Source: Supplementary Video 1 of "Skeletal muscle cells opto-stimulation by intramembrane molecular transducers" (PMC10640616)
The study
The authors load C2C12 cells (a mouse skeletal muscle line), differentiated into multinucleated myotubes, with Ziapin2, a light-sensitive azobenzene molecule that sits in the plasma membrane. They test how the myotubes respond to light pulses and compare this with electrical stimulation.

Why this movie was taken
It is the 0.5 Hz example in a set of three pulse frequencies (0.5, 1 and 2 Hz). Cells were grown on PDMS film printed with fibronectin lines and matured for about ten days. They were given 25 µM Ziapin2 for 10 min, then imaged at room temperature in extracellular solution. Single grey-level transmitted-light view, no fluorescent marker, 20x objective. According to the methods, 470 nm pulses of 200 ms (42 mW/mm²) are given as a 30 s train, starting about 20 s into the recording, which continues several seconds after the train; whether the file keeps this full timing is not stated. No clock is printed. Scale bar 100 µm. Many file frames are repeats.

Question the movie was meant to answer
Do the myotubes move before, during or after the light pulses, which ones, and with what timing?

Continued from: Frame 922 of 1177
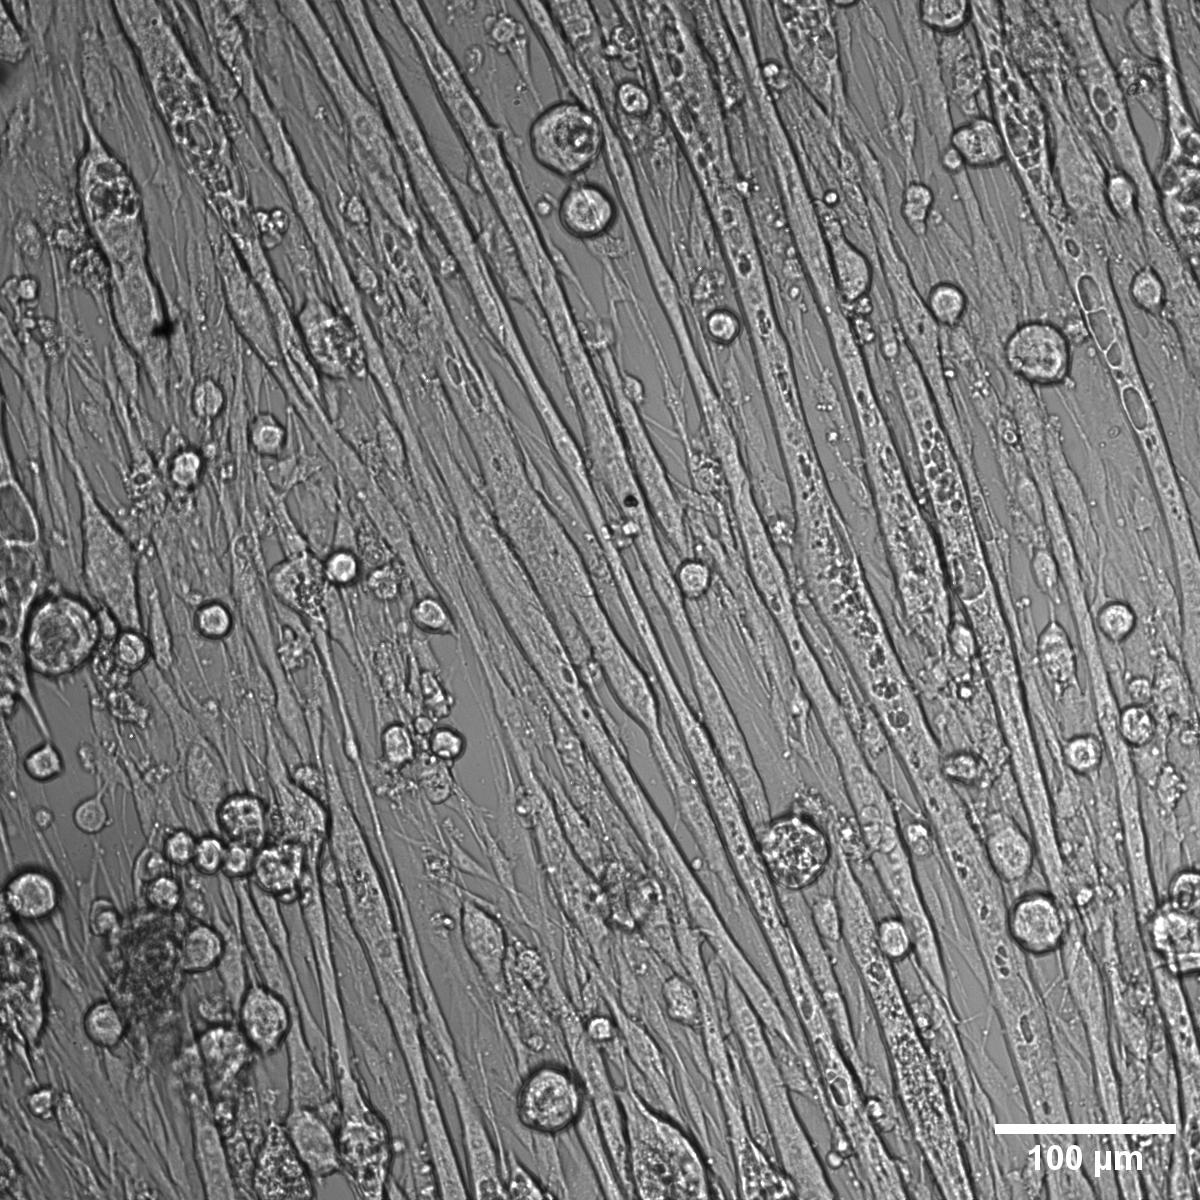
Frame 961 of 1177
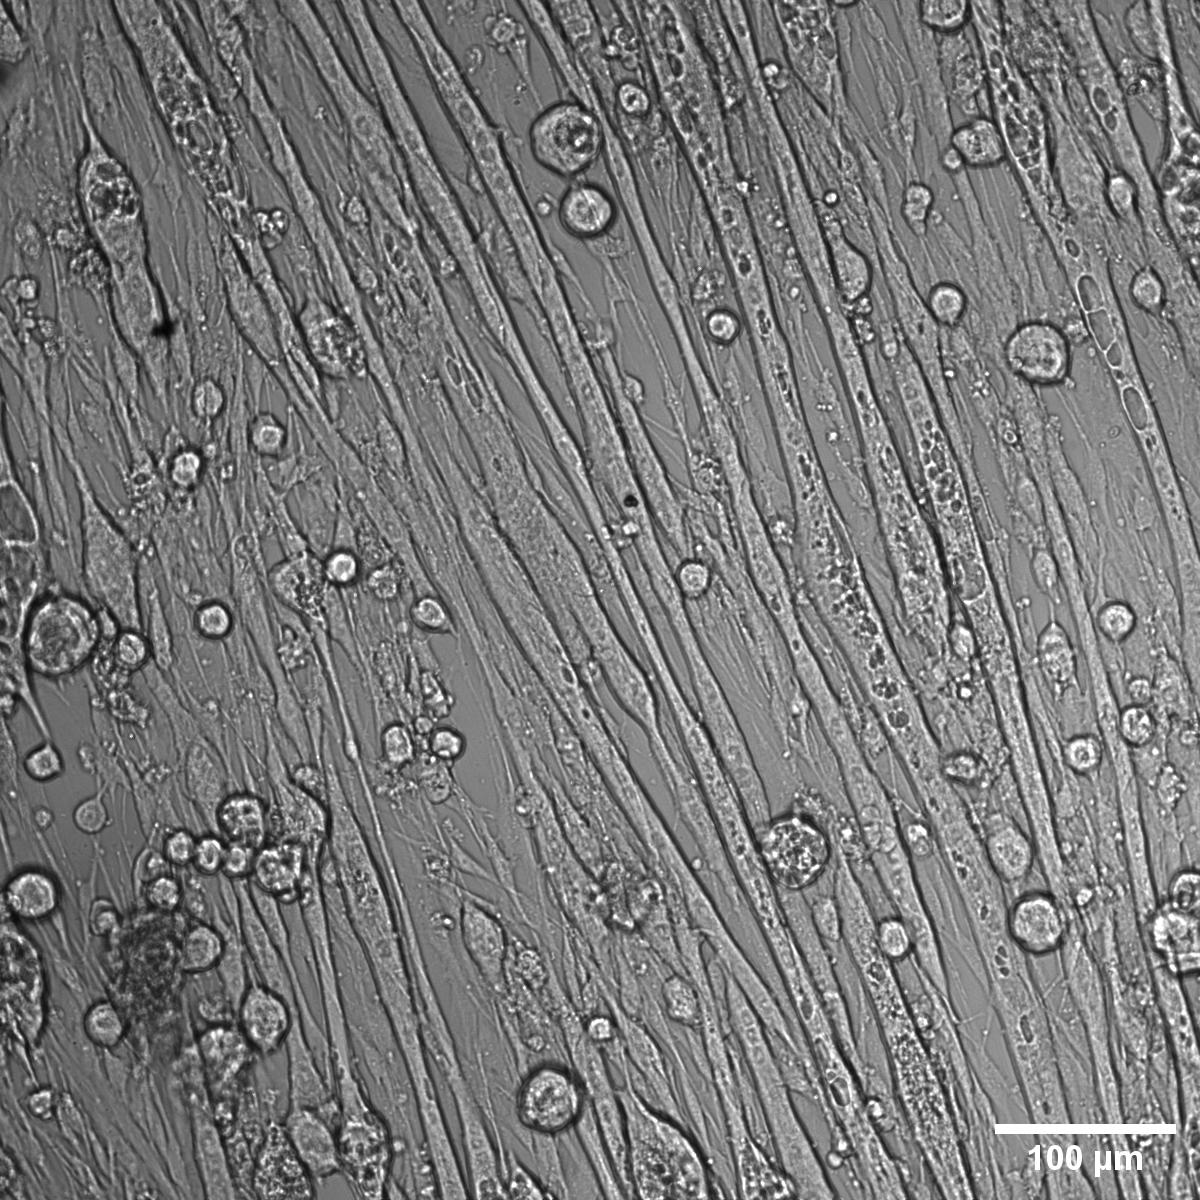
The fourteenth twitch takes place, and the fifteenth is starting as the interval ends. In the long parallel group the broad central fibre again draws in toward its middle by up to about 3.9 µm and relaxes; the myotube beside the rounded cluster moves about 2.8 µm in the same moments. Each response starts as the light ends and stands alone, with a long quiet period before the next pulse.

At 0.5 Hz there is no summation of twitches, because calcium and force have mostly fallen long before the next release. What does add up is the small unrecovered part: by now the resting position of the central myotube lies about 2 µm toward shortening, half the size of a twitch. Slow residual tension and a yielding attachment are both possible. The dark particle lying on another myotube nearby, and the fibres beyond it, stay in place, so the pull does not spread across the sheet.

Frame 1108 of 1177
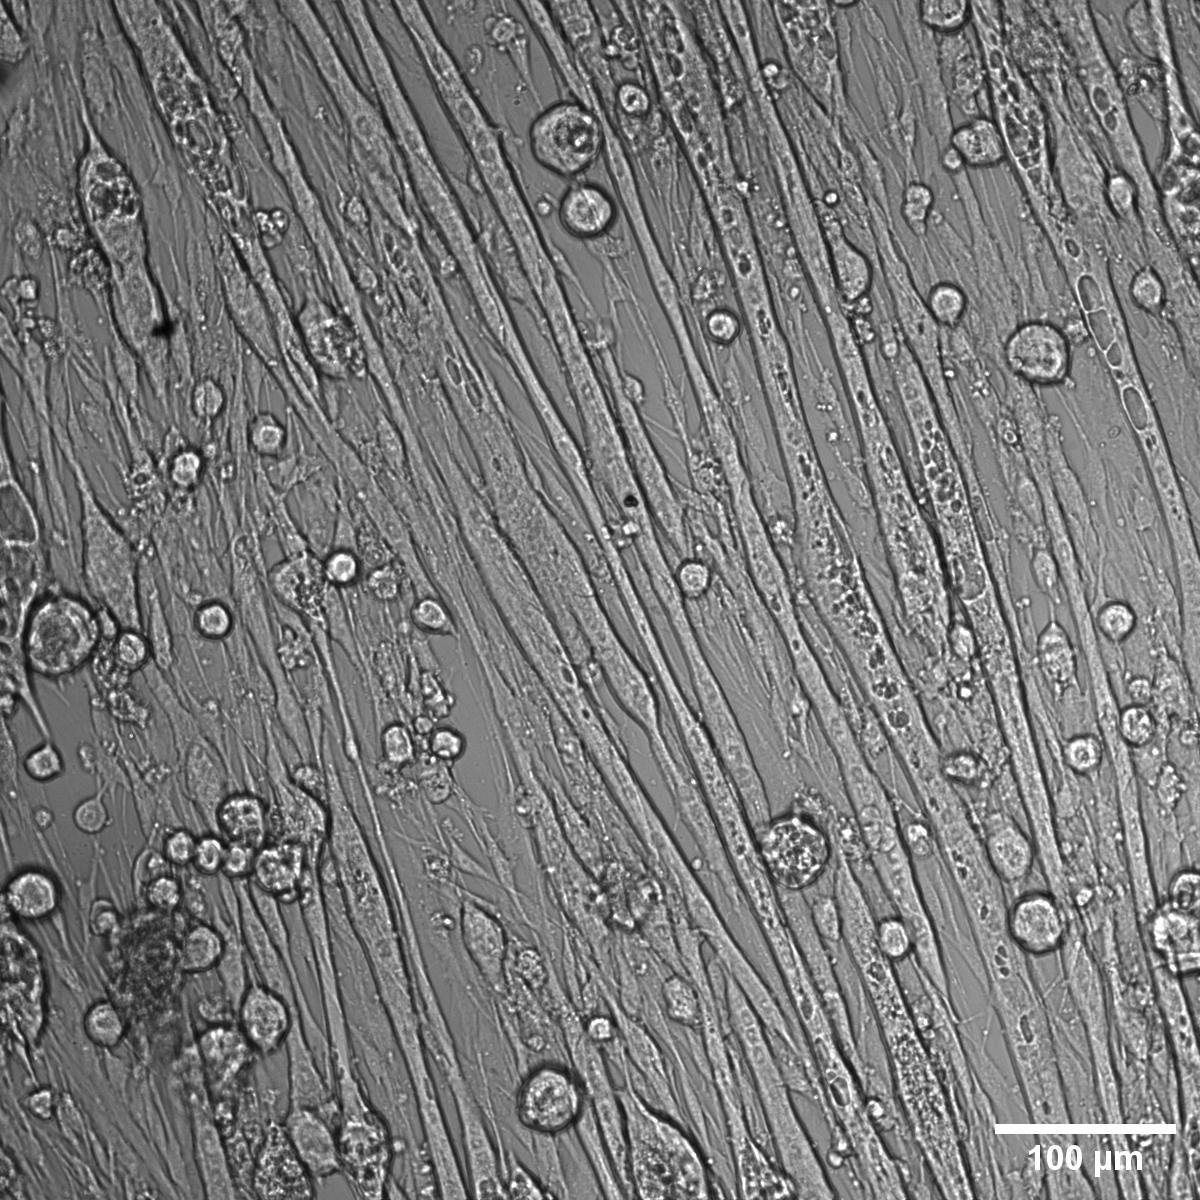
The fifteenth twitch peaks at once and relaxes within about half a second, and then the myotubes fall silent. No further pulse arrives and no fibre contracts again for the rest of this stretch of more than seven seconds. The contractions therefore stop when the light stops, so the train has not started an ongoing rhythm in these cells.

What follows is slow. The central myotube does not spring back to its original place but creeps toward it, from about 2.1 µm to 1.8 µm of remaining displacement, and the myotube beside the rounded cluster recovers in the same way. Some tension stored during the train, or a stretched anchorage, is probably letting go gradually; this is far short of a contracture. Vacuoles in the far-side myotubes keep their spacing and shape, and the smooth fibres show no swelling or blebbing, so acute damage from the light and Ziapin2 is not evident.

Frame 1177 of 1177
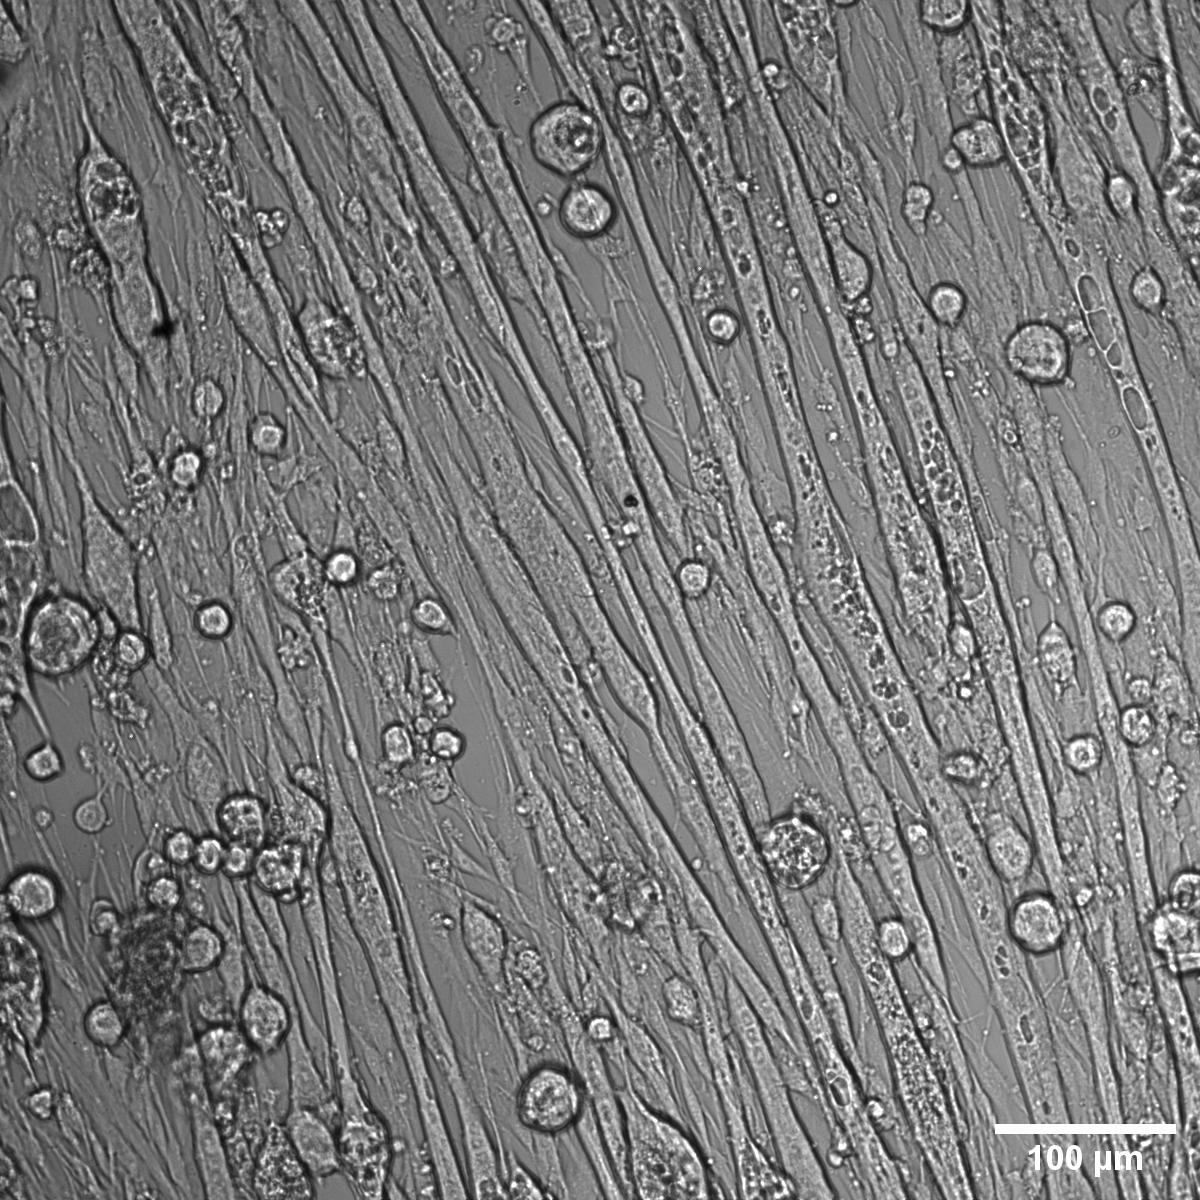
The myotubes end the recording without twitching, but not quite where they began. In these last three to four seconds no fibre contracts, so the light train has not left spontaneous activity behind it. The broad central myotube still sits about 1.8 µm toward its shortened position, and the one beside the rounded cluster about 0.5 µm, with only a very slow return. SERCA has had time to clear released calcium, so the remainder is perhaps a rearranged hold on the fibronectin more than active tension.

Over the whole movie a subset of myotubes gave one contraction for each of fifteen pulses, starting about 0.2 s after light onset, while the fibres away from the rounded cluster gave none. That ties the movement to light. It does not by itself show that Ziapin2 is the transducer: unlit cells, lit cells without the molecule, and calcium or voltage recording would be needed.

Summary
C2C12 myotubes shorten when depolarization activates Cav1.1, RyR1 releases stored calcium and myosin pulls on actin; SERCA then restores rest. Ziapin2 is meant to start this chain by changing membrane capacitance under light.

The movie shows a quiet baseline, then fifteen twitches, one for each light pulse, and then silence. A faint brightening of the whole field, cell-free gaps included, marks each pulse. Pulses come every 38.3 file frames, so 0.5 Hz makes one frame about 52 ms and the file about 61 s: baseline to frame 420 (22 s), the train from there to about frame 960 (50 s), and recovery to the end. Points on the broad central myotube converge by up to 3.6–4.0 µm, and a segment of about 180 µm shortens by 2–3 percent. Twitch size does not fall through the train. The relaxed position of this fibre creeps toward shortening, by about 2 µm, and recovers only partly afterwards. No swelling or blebbing of the myotubes appears.

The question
Before the pulses (frames 1–419) no myotube twitches. After each pulse the same cells contract: the main ones begin about 0.2 s after light onset, just as the light goes off, peak near 0.35 s, are half relaxed near 0.5 s and have a slow tail of about a second. After the last twitch (frames 961–970) none follows.

The clear responders are the broad central myotube with the paired vacuoles (up to 4 µm), the broad myotube beside the rounded cluster (about 2.8 µm) and a myotube beside a granular rounded cell (about 1.6 µm). The slender myotube, bent cell and rounded cells near them move less and are probably mostly dragged. Myotubes on the side away from the cluster, smooth or vacuolated, stay still. The 1 Hz movie of the same study also shows one burst of movement per pulse, thirty in all.

The contractions are tied to light, but the movie holds no unlit or Ziapin2-free control and no voltage or calcium signal, so the transducer and the steps between are inferred.

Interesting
1. The contraction waits for the end of a 0.2 s pulse. Ziapin2 in cardiomyocytes gives a hyperpolarization and then a depolarization (PMC9984557), which could delay firing; a light-off trigger is another reading. The delay is clear, its cause a guess. Varying the pulse length with voltage imaging would separate them.

2. The resting position of the central myotube shifts with every twitch, most after the first. This may be slow crossbridge release or slip of the anchorage. The shift is clear. Calcium imaging, blebbistatin and beads in the PDMS would tell them apart.

3. Heavily vacuolated myotubes mostly stay still, and one moves only about 0.2 µm, yet the strong responders also contain a few vacuoles. Dilated T-tubules could weaken Cav1.1–RyR1 coupling, or the vacuoles could be autophagic or lysosomal. Confidence is low. A membrane-impermeant dextran, LAMP1 staining and calcium imaging of both classes would test it.

4. Several granular spheres reach 35–40 µm, large for single myoblasts, and one moves about 1.2 µm with each twitch, peaking about 0.1 s after the main myotubes. It may be a passenger on a slower fibre, or a retracted myotube. Many small rounded bodies also change between the baseline and the end, out of step with the twitches, perhaps as debris or blebbing, dying cells. Confidence is low; myosin heavy chain and Annexin V staining would help.

